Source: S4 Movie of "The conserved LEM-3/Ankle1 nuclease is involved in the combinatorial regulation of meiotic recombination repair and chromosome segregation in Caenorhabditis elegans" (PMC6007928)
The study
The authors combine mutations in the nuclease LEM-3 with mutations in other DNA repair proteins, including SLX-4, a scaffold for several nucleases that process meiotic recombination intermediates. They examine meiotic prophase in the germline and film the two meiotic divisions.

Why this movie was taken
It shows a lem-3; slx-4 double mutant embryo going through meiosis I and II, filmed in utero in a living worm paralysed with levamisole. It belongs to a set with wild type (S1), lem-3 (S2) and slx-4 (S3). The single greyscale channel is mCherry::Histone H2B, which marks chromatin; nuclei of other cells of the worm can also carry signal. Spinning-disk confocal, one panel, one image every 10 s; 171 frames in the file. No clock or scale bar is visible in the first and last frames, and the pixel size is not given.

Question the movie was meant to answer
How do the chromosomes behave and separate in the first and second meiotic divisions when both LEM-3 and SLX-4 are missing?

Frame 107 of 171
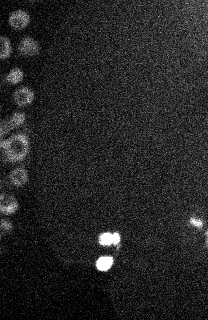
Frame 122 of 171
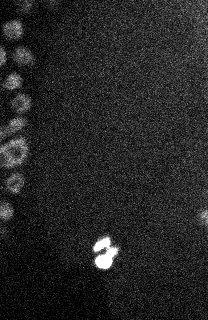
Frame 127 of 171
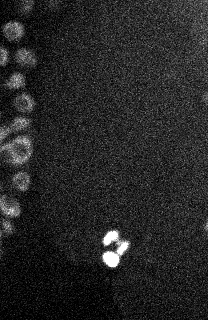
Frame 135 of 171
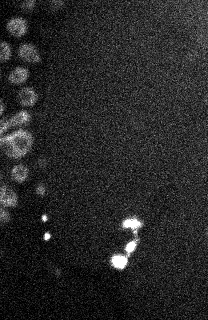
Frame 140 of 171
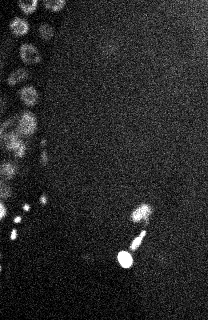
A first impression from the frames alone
Chromatin link between sister sets lasts through late anaphase II and is drawn into a beaded thread. Seen: the two meiosis II sets stay joined on one side from the split near frame 111, first by a broad neck (frames 117-122), then a thin strand (127-132), then a beaded thread when the view changes (135-137). Known: wild-type sisters separate cleanly once cohesin is cleaved, and SLX-4 and LEM-3 act on DNA links. Inference: a DNA connection remains uncut after cohesin loss. The notes report no comparable lasting link in the three companion films, so the two proteins may back each other up at this step.

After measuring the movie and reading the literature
Sister sets linked in anaphase II: paper's result
In one worm egg lacking two DNA-repair proteins, a thin chromatin strand still joins the egg's chromosomes to the second polar body late in the second meiotic division; the paper already marks this link and counts such links in 19 of 19 embryos, and the thick 'link' the first reader saw is mostly the second polar-body set itself.

The first reader's time span is not confirmed, and the broad 'link' is mostly something else. A thinner strand is real, and it is the result this movie was published to show.

Following the chromatin from anaphase I settles which body is which. The sets part at frames 50-60, and the lower one rounds up as the first polar body, lasting to about frame 160. The upper one becomes the metaphase II plate, which splits at frames 110-111 into two parallel bars. The upper bar is retained and becomes the pronucleus; the lower is the second-polar-body set, lying against the first polar body. The reader's neck, rod and middle bead are therefore mainly the outward sister set. In frame 136 that body has about half the signal of the retained set (clipped), a lot for a thread.

Above it runs a true strand. I took the dimmest point on the brightest path joining the two sets and compared it with empty field. Unlinked controls fail this test when plates are 20 pixels apart or less, so frames 111-134 cannot be decided by number. At frames 135-139, gaps 23-28 pixels, the strand exceeds the null by 13-53 grey levels in 5 of 5 frames. Controls at gaps of 23 pixels or more exceed it by at most 9: wild type +9 once, the second lem-3 embryo +3 to +6, slx-4 +4 falling to -5. Signal is marginal at 140-141 and lost by 142. The beaded look arrives with a jump in view at 134-135.

There is also a meiosis I tether, from the metaphase II plate towards the first polar body, above its null in 7 of 7 tested frames, one marginally (92-108). The anaphase II strand may be that old homologue link, stretched again.

The paper reports meiosis II linkage in 19 of 19 double mutants and cites this movie. Fig 7F carries arrowheads on both anaphase II links in what looks like frame 139, and Fig 7G plots the counts. Its slx-4 count, 4 of 14, argues against a strict need to lose both proteins: losing LEM-3 raises the frequency.

Cause is untested here. H2B shows chromatin, not joint molecules; SPO-11 dependence was shown only at diakinesis in other double mutants. The nearest other paper, PMC7508374, describes the same tether to the first polar body and LEM-3-dependent bridge resolution.

What is left as new is small: in one embryo the strand is last clearly seen nearly five minutes after the split. Interest is low.

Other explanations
1. The 'link' is only the second-polar-body set, the first polar body having been taken for the outward set. For: tracing from frame 50, split at 110-111, middle-body signal. Against: a thinner strand above it in 5 of 5 frames. Right for neck, rod and bead. Explains everything: 0.05.
2. Blur between close, clipped plates. For: at 20 px or less unlinked controls also beat empty field, and wild type (+9 at 23 px) and lem-3 B (+3 to +6) still do slightly. Against: excess at 135-139 is +13 to +53 at 23-28 px. Cannot be rejected for 111-134; for 135-139, 0.06.
3. Old homologue tether from meiosis I, stretched again, rather than a new sister link. For: tether from the same edge of the plate at 92-108. Against: about 42% of double mutants have meiosis II linkage only (Fig 7G, by eye). In this embryo about 0.5; compatible with the main explanation.
4. Uncleaved cohesin, catenation or under-replicated DNA: not excluded, 0.2.

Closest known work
PMC6007928 (source, passages and figures opened): same movie, same two links, arrowheaded, counted and explained the same way. Left as new: only how long this one strand is seen.
PMC7508374 (nearest other paper, passages opened): C. elegans fusion chromosomes with excess crossovers. Same: anaphase I bridges, first polar body tethered to the MII spindle, LEM-3-dependent resolution, tethered sister sent preferentially to the polar body. Differs: LEM-3 and SLX-4 present in the main strain; anaphase II bridging rare (2/65).
PMC3715425 (passages opened): resolvase double mutants with anaphase I bridges and first polar body kept close, finally separating in meiosis II; backup activity predicted. Differs: LEM-3 not studied.
PMC5820297 (passages opened): LEM-3 at the mitotic midbody processes bridges; lem-3; slx-4 synthetic lethality. Differs: mitosis.
PMC11975286 (passages opened): LEM-3 biochemistry; no meiosis II link in them.

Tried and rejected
Threshold components: cannot separate set from link, bodies clipped. Empty-field null alone: too lenient; extended to every movie, it is beaten by unlinked plates at 20 px or less and slightly by wild type and lem-3 B at 23-26 px. My earlier span of 131-139 was therefore narrowed to 135-139. Far-side halo: usable for the retained set, not where a neighbouring body enters the sector. Positive control, slx-4 anaphase I bridge visible by eye: found (177 vs 22 at 14 px, 69 vs 21 at 17 px, 27 vs 21 at 21 px; frame 22 at 11 px unusable because its null saturates at 255), but those gaps are too short to separate it from blur by number alone. Wild-type anaphase I is empty (4-8 at 20-25 px). Cut at frame 140: not claimed. Pixel match to Fig 7F: no figure file in the sandbox, so by eye.

